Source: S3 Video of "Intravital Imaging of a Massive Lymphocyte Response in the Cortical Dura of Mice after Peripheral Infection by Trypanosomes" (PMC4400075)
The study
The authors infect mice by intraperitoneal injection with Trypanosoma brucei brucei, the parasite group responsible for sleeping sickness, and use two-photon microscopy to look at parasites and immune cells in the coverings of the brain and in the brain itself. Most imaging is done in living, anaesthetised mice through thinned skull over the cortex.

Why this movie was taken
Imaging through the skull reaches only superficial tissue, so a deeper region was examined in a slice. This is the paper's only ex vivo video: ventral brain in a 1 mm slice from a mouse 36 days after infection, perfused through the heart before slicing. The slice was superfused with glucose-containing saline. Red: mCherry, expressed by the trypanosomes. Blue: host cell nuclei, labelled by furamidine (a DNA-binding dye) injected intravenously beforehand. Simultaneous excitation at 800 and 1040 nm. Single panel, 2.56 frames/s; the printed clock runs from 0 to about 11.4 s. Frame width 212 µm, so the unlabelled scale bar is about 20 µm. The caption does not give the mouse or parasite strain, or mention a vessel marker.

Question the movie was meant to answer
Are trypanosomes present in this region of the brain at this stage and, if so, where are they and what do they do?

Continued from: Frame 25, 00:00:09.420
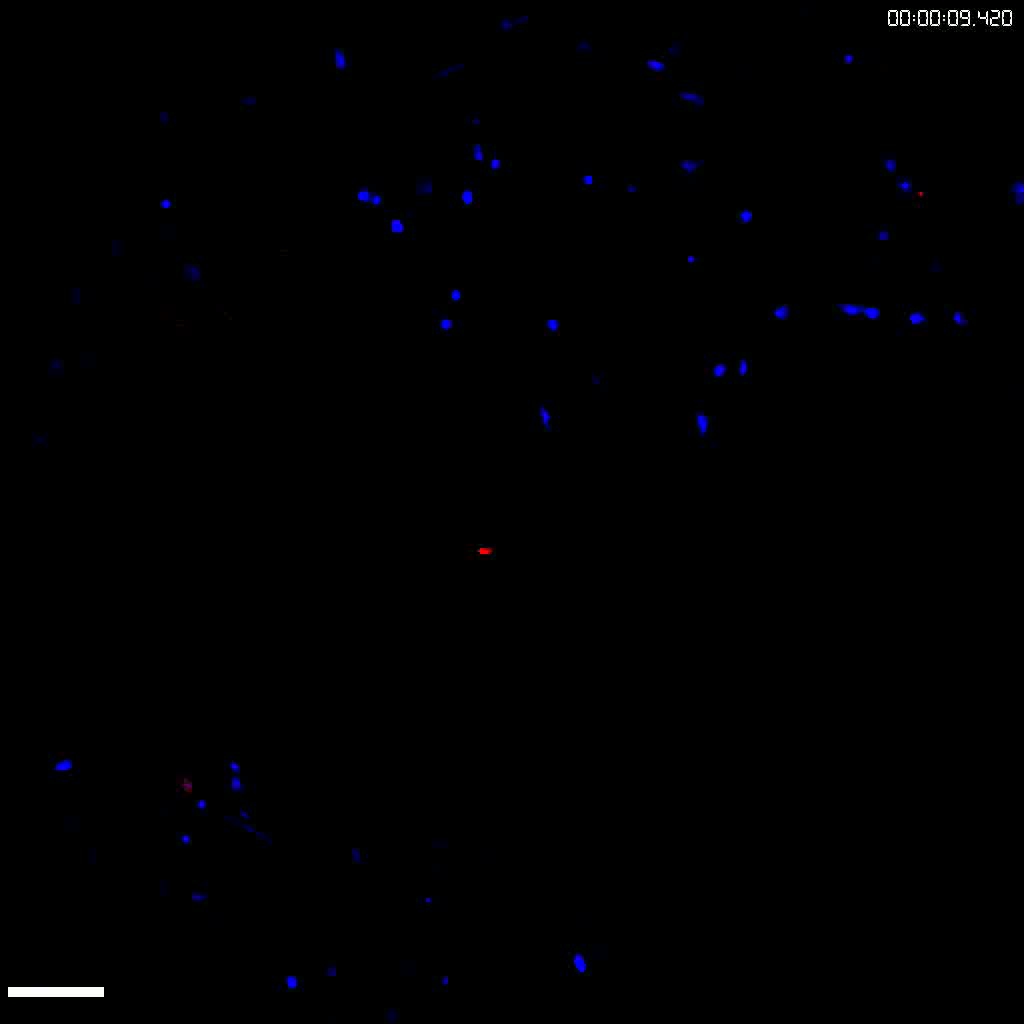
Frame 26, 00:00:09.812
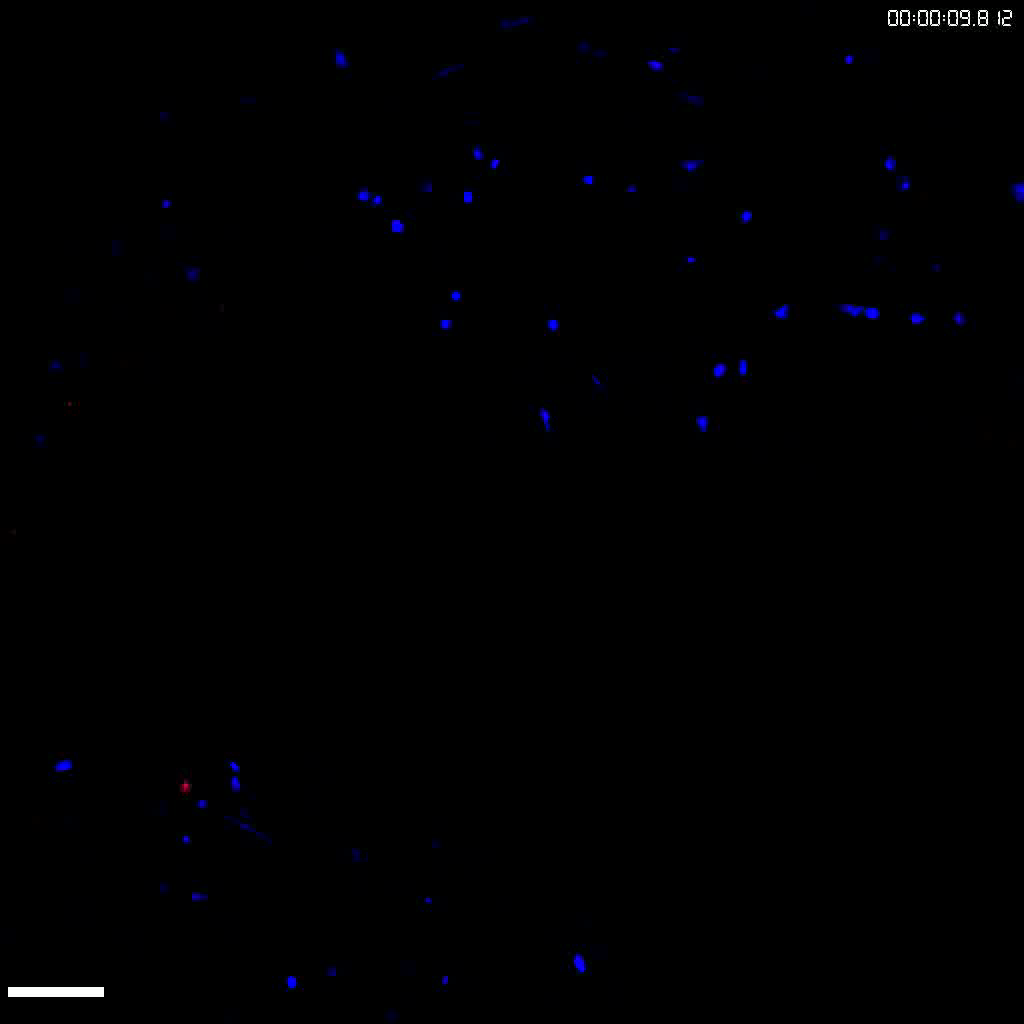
The trypanosome in the zone without labelled nuclei has left the optical section again: its thin streak disappears within 0.39 s and no comparable body appears elsewhere in that zone. Its previous frame already showed less of the cell, so it has probably finished tilting or moving up or down. One missing frame cannot separate a bend out of plane from swimming in depth. Some host nuclei shorten or dim while the thin one sharpens, so a small focus change may contribute, but most stay bright and in place, so it is unlikely to remove such a bright cell by itself.

The third parasite does the opposite, gathering from a dim cluster into a brighter, compact body about 2 µm across at its usual place. This repeats its earlier cycle and supports flexing at one site. The small mCherry spot beside the pair of nuclei vanishes again, and a few faint specks elsewhere are too weak to identify as parasites.

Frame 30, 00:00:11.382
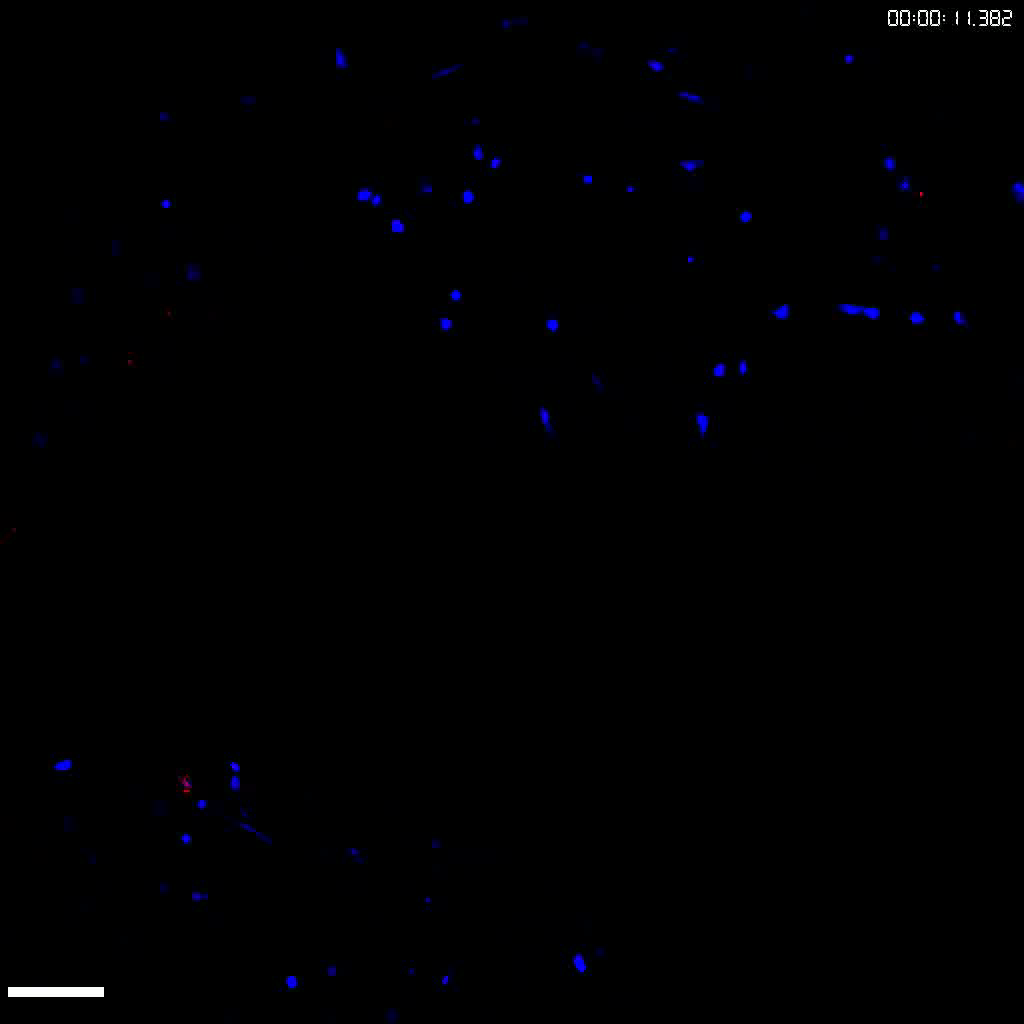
The third parasite stays at its usual place and keeps flexing. It spreads into a faint curve, gathers into a brighter, longer body, fades to a thin streak and ends as a short zigzag, while nearby nuclei hold position. With blood flow ended, the flagellum is the likeliest motor.

The body at the field's edge, whose motility I called uncertain, now looks more like a living trypanosome: it brightens, shrinks to a dim spot, returns as a bright speck with a second speck a few micrometres away, then fades. Its centre has also wandered by more than 1 µm since it was first seen. Some faint nuclei sharpen and faint signals flicker here, so this is suggestive only. A tiny mCherry spot flashes once more at the margin of the zone without labelled nuclei, about 1 µm from the compact body seen there at 7.07 s. It may be the same cell, or part of it, dipping into the plane.

The parasite beside the nucleus does not return, so it may not have been tethered as I inferred. Live trypanosomes are therefore probably present in this ventral tissue: most bend at one place, and one also moved slowly along a curved path. Whether they lie inside vessels, around them or in parenchyma remains unresolved.

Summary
Trypanosomes carry their own motor, a flagellum attached along the cell body, so they can keep moving after perfusion and slicing end blood flow. In this day-36 ventral slice, two bright mCherry-positive bodies and a fainter one bend while host nuclei hold position. In the zone without labelled nuclei, one parasite refolds continually as it follows a curved path: it moves nearly 6 µm away, about one visible body length, by 1.6–2.7 s, then turns back to within 2 µm of its start at 4.71 s. The path totals about 16 µm, and successive steps mostly agree in direction, so this is more than wriggling in place. It is gone by 5.10 s. A similar body, possibly the same cell, bends in that zone at 7.85–9.42 s, then leaves the plane.

The parasite beside a nucleus stays within about 2 µm and shifts back and forth, probably flexing in and out of the plane until about 7 s, and is not seen again. The third body reshapes at one site to 11.38 s. Distances and speeds may be three to four times too small: nuclei here measure about 2 µm across, against about 8 µm in another movie of this paper. The beat itself is too fast to resolve.

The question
Partly answered. Motile trypanosomes are very probably present in this ventral tissue: mCherry bodies refold independently between 0 and 4.71 s and again at 7.85–9.42 s. One makes a slow, curved excursion and the others bend with little net displacement; no long-range swimming can be followed. Disappearances at 3.93, 5.10 and 9.81 s suggest movement in depth, but one plane cannot separate swimming from bending.

Their location is only roughly answered: one beside a host nucleus, one in a zone without labelled nuclei and one, less certain, among nuclei. Without a vessel marker, "in the brain slice" does not mean "in parenchyma". In other work motile trypanosomes were seen in perivascular space and parenchyma [PMC3432051], whereas another study found the parenchyma highly restrictive and parasites swimming in cerebrospinal fluid [PMC10534015]. One slice also cannot show how common they are.

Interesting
First, the parasite in the nucleus-free zone loops over about one body length, whereas the one beside the nucleus only shifts back and forth. In a simulation, a trypanosome bent at mid-cell circles with a radius smaller than its own length [PMC6737910], so a bent posture could explain the loop; different space or adhesion could also explain the contrast. Confidence is moderate for the difference and low for the cause. Fast volumetric imaging with vessel, basement-membrane and fluid-space labels would test it.

Second, the third body appears to combine mCherry with furamidine signal, unlike the bright parasites. The furamidine signal stays in one place when mCherry fades (1.57, 4.71 and 10.21 s), so overlap with a faint host nucleus is the simplest reading. Furamidine also labels trypanosome DNA, and parasite material inside a phagocyte is possible. Confidence is low. Spectral unmixing, z-stacks and phagocyte markers would separate these.

Third, a tiny spot beside a pair of nuclei recurs in 20 of 30 frames without moving 0.5 µm, and fainter spots recur at several other places, so these are probably not random noise. They could be debris, autofluorescence or parasites seen end-on. At the margin of the nucleus-free zone, by contrast, the recurring spot wanders by about 2 µm, which could mean another living cell. I am fairly sure they recur, but not what they are. Uninfected slices, emission spectra and parasite-specific staining would tell.

